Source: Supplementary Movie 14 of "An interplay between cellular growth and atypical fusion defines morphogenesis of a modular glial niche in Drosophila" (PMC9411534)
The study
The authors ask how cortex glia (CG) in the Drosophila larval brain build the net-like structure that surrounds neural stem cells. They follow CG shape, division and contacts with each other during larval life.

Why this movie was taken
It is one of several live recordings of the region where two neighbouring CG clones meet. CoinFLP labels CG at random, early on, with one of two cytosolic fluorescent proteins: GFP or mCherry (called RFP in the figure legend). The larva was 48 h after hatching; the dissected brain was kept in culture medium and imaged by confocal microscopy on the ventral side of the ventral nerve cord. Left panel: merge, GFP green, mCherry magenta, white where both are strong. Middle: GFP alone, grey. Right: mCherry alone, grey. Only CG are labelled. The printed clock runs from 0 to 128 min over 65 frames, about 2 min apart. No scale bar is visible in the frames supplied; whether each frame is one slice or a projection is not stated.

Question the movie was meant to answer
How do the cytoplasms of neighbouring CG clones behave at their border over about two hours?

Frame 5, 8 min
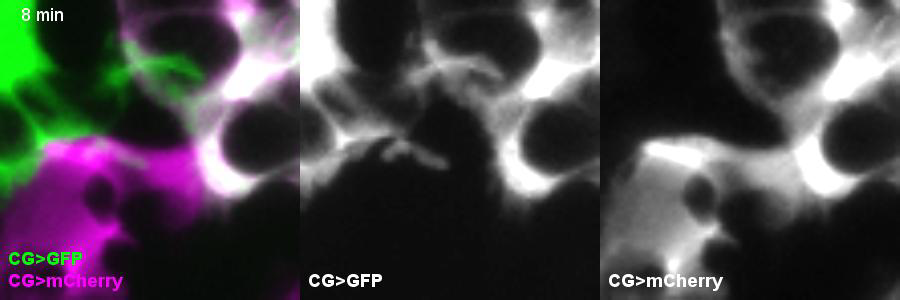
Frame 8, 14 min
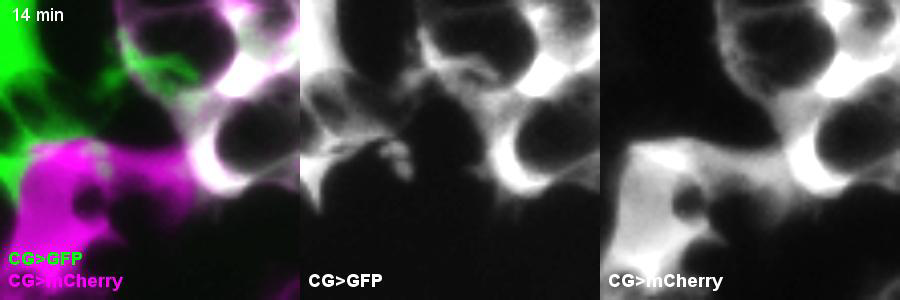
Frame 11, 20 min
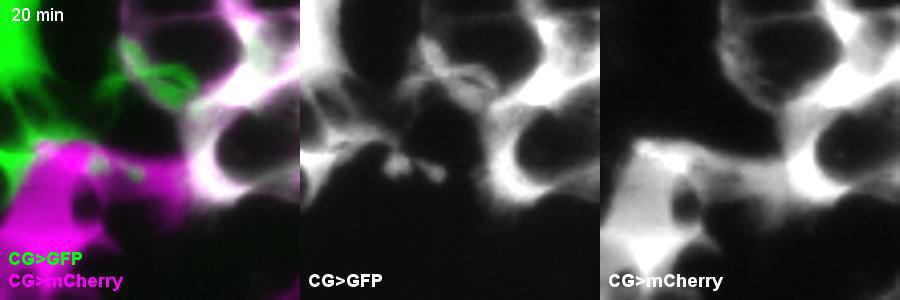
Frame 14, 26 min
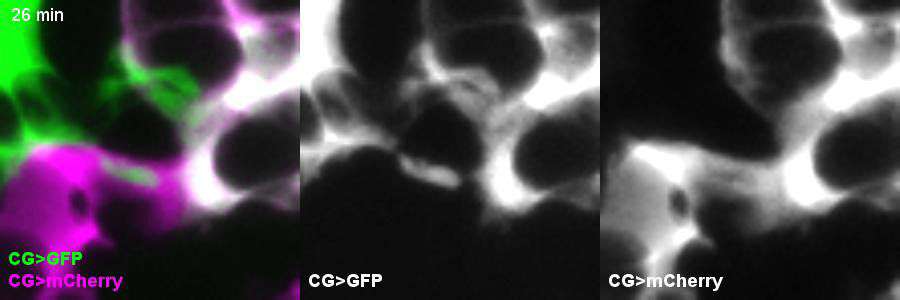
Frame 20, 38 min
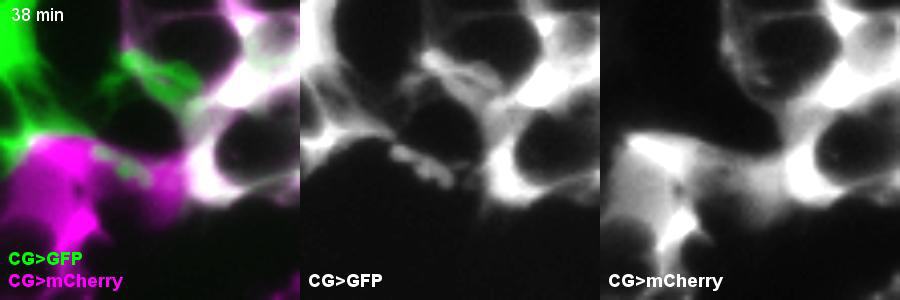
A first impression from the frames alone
GFP process appears to tunnel into its mCherry neighbour, leaving a matching mCherry deficit without mixing. Seen: mCherry is weaker under the GFP finger or its lobes in several frames (20, 28, 84 and 128 min), and the weak area changes shape as the process does. GFP never spreads into the wall. A process lying on top of a thicker wall should leave mCherry unchanged, so displacement or invagination is more likely. Inference: CG may indent each other deeply for hours, as an adhesion structure, a step toward engulfment, or a failed or pre-fusion state. Purpose is unknown.

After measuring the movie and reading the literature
Glial finger pushes neighbour's cytoplasm aside without visible mixing
In one film of a fly larval brain, a glial cell's moving finger displaced its neighbour's cytoplasm in all 63 testable frame pairs over about two hours with no clear leakage, although the paper captions this film as exchange of cytoplasm.

First, what this movie cannot settle. Without z-stacks or a membrane marker, a tunnel cannot be told from a groove in the wall surface, and nothing here tests why the finger forms. A static count of dark spots also fails to support the claim (10.4% of wall under GFP, 10.0% elsewhere), probably because the wall is uneven.

Cortex glia form large units that meet at borders and sometimes fuse. Here one GFP unit sends a lobed finger along a wall of its mCherry neighbour. The test in time is clear. Where GFP arrived between consecutive frames mCherry fell by about 11%, and where it left mCherry rose by about 10%. The difference had this sign in 63 of 63 testable pairs; GFP changes taken from other times gave 0.001 +- 0.018. The same code in the nearby mixed region, where both labels share the cytoplasm, gave the opposite sign in 63 of 63 pairs. The finger therefore does not behave like shared cytoplasm. The result held at three thresholds and away from wall edges.

GFP in the wall away from the finger did not rise over 65 frames. One measurement goes the other way: GFP in the mCherry column rose by about one grey level (p=0.011), which may be scatter or focus, or a trace of transfer. The paper's FLIP data include restricted connections between zones, so a slow leak is possible.

The same displacement appears in both other border movies opened (30/35, 25/26 and 23/27 pairs), in one of them in both directions.

The geometry is open: mCherry was brighter on both sides of the finger in a majority of columns in only 6 of 64 frames. I put displacement by a separate process at 85% and a mostly enclosed tunnel at 50%.

The source paper partly has this. It describes "tunnelling into the reciprocal cells" for Fig. 7b, but captions this movie, Fig. 7c, as exchange. A reviewer asked whether such protrusions enter the cell or pass over it. What is left as new is the measured displacement, and that this movie behaves like the probing case in the supplied frames. That concerns one finger, and does not challenge fusion shown by other means. Invading protrusions before fusion are known in fly muscle.

Next: orthogonal views of the authors' z-stacks (0.5 um steps).

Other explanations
1. GFP cytoplasm entering the mCherry cell by an open connection in this wall (the caption's reading): about 8%. Against: opposite sign to the mixed region, 63/63 each; flat wall. For: GFP in the mCherry column rose by 1 grey level (p=0.011); restricted pores exist in this tissue; other planes unseen.
2. Finger lying on the surface without affecting mCherry: about 4%. Against: 63/63. For: the static hole count (10.4% against 10.0%).
3. Groove in the surface instead of a tunnel: about 35% (a form of the best explanation). For: rims on both sides in a median of 15% of columns. It cannot be separated in the supplied frames.
4. Optical or display artefact (crosstalk, quenching, drift, focus): about 2%. Against: mixed region positive in 63/63 by the same code, flat time-shifted nulls, effect kept 8 px from edges.
5. Wall yields first and the finger follows: about 15% as cause. Two-minute sampling cannot say.

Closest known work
PMC9411534 (source; opened) is nearest: it already describes protrusions tunnelling into reciprocal cortex glia for Fig. 7b. Left as new: the measured displacement with a shared-cytoplasm control, and that Movie 14, captioned exchange, behaves like the tunnelling case.
PMC4256407 (opened): fly myoblasts send wide invasions and thin filopodia into the myotube before fusion; actin foci average about 12 min, some >30 min. Same: dynamic protrusion into a partner. Differs: muscle, ends in fusion.
PMC10635556 (opened) and PMC8987577 (opened): cortex glia encasing and tiling; no such fingers in the passages found.
PMC5895750 (search opening only): invaginating spinules, including into glial processes. PMC4978518 (search opening only): membrane invaginations in sea squirt embryos.

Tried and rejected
Wall masks in checks removed most of the finger (weak or contrary values); found by overlay and replaced. Static hole counting and static correlation did not support the claim clearly and are reported. Rejected by test: bleed-through, edge effect, drift, repeated frames, threshold choice, channel coupling. Not possible with these frames: z position of the finger, membrane count, which cell leads, purpose.

